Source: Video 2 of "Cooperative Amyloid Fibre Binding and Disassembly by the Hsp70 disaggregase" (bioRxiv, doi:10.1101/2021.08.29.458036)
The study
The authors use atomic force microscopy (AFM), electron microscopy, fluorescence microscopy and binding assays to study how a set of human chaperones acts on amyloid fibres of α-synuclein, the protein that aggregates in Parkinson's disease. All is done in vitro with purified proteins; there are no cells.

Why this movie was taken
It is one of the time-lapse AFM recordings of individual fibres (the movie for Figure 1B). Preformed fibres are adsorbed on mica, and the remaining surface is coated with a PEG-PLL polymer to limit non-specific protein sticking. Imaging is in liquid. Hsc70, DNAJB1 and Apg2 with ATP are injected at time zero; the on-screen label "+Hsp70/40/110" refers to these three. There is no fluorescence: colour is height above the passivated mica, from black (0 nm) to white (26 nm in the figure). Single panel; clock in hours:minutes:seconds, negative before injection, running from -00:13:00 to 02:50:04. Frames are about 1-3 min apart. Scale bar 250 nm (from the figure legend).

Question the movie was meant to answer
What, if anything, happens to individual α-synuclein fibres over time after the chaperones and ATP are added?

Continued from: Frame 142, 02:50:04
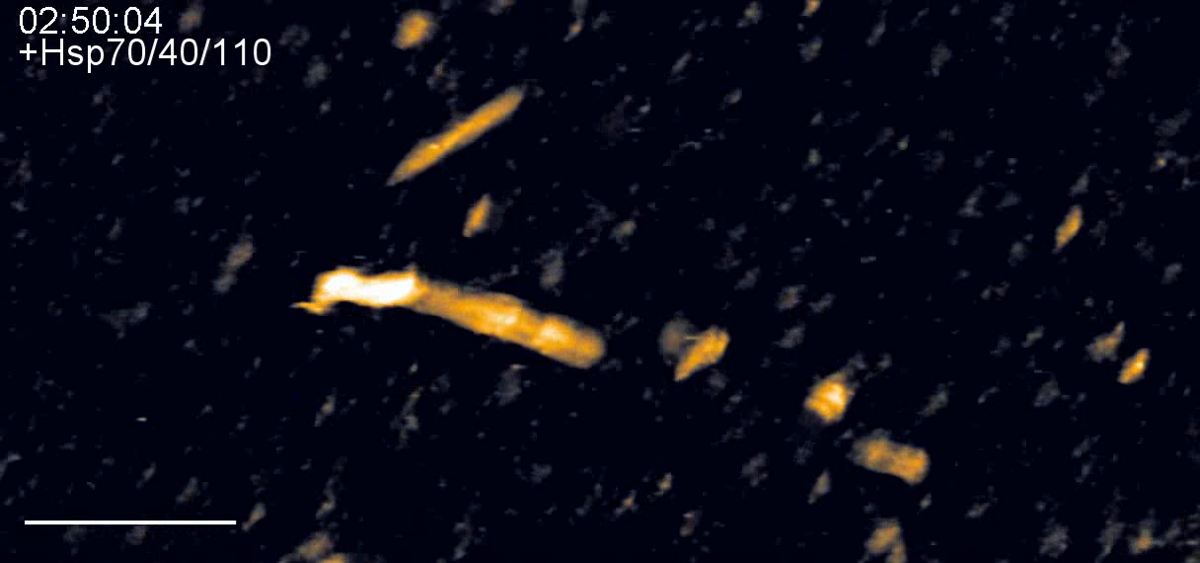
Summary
Α-Synuclein fibres are stable cross-β stacks. From other work, DNAJB1 recruits Hsc70, Apg2 recycles it, and crowded Hsc70 pulls subunits out using ATP. For nearly 12 minutes of scans without chaperones, the two well-adsorbed fibres held, while an overlying assembly broke up and left a tall stub. From about 3 minutes after injection, the fibres became broader and taller in patches, probably through chaperone loading, and from 00:12:13 a dense patch rose over one end of the long fibre. Little length was lost until 00:36:36-00:37:53, when the short fibre fell from about 255 to 170 nm and the long one lost about 110 nm, followed by its tip piece. The remaining end segment then proved loose: it all but vanished at 00:39:10 and was back one scan later. Later bursts removed about 240 nm of the long fibre's middle by 01:38:12, about 140 nm of its crowded end by 02:01:18 and roughly 45 nm more by 02:03:52, and about 150 nm of its far piece by 02:05:09, with long pauses between. By 02:50:04 about a third of the long fibre remained.

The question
The movie answers it partly. After chaperones and ATP, individual fibres first thicken unevenly, then break and shorten in sudden bursts separated by long pauses; this is clear at 00:37:53, 01:38:12, 02:01:18 and 02:05:09, against intact fibres at 00:25:03. Both fibres are affected, but unequally. Bulk measurements show that this system takes monomers directly from fibril ends [PMC8516981], which would fit. The movie does not show monomers leaving, and each scan takes about 77 s, so release of larger pieces is possible. It also lacks a long no-chaperone or no-ATP control, so it cannot by itself exclude a contribution from the scanning tip.

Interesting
First, retreating ends all face the same way: in all four long-fibre bursts, and at the short fibre's one receding end. The fibre in the companion recording (Video 1) also retreats from the end facing that way, led by a tall patch. Later work describes the bursts as unidirectional [PMC11955550], and fibre polarity could explain it, but three fibres might share a direction by chance, or the tip could impose it. I am confident of the pattern, less of the cause. Rotating the scan and comparing many fibres lying in different directions would test it.

Second, the third run stopped at the old stub and stayed there for about 46 minutes, with a flexible hook at the end. A stacked second fibre may block extraction, as laterally associated fibrils resist this disaggregase [PMC8657883]; confidence is low, because other runs stopped where there was no stub. Comparing stopping points on single and bundled fibres would test this.

Third, the large mid-fibre loss had forerunners: a raised stretch with a sharp edge from 01:08:41, a fine crease at that edge at 01:12:32, a fracture beside it at 01:27:56, and the loss about ten minutes later. A local weakness may become a break, and the break an end from which a run starts; I am moderately sure of the order, not of cause. Cutting fibres with the tip, with and without chaperones and ATP, at faster frame rates would test it.

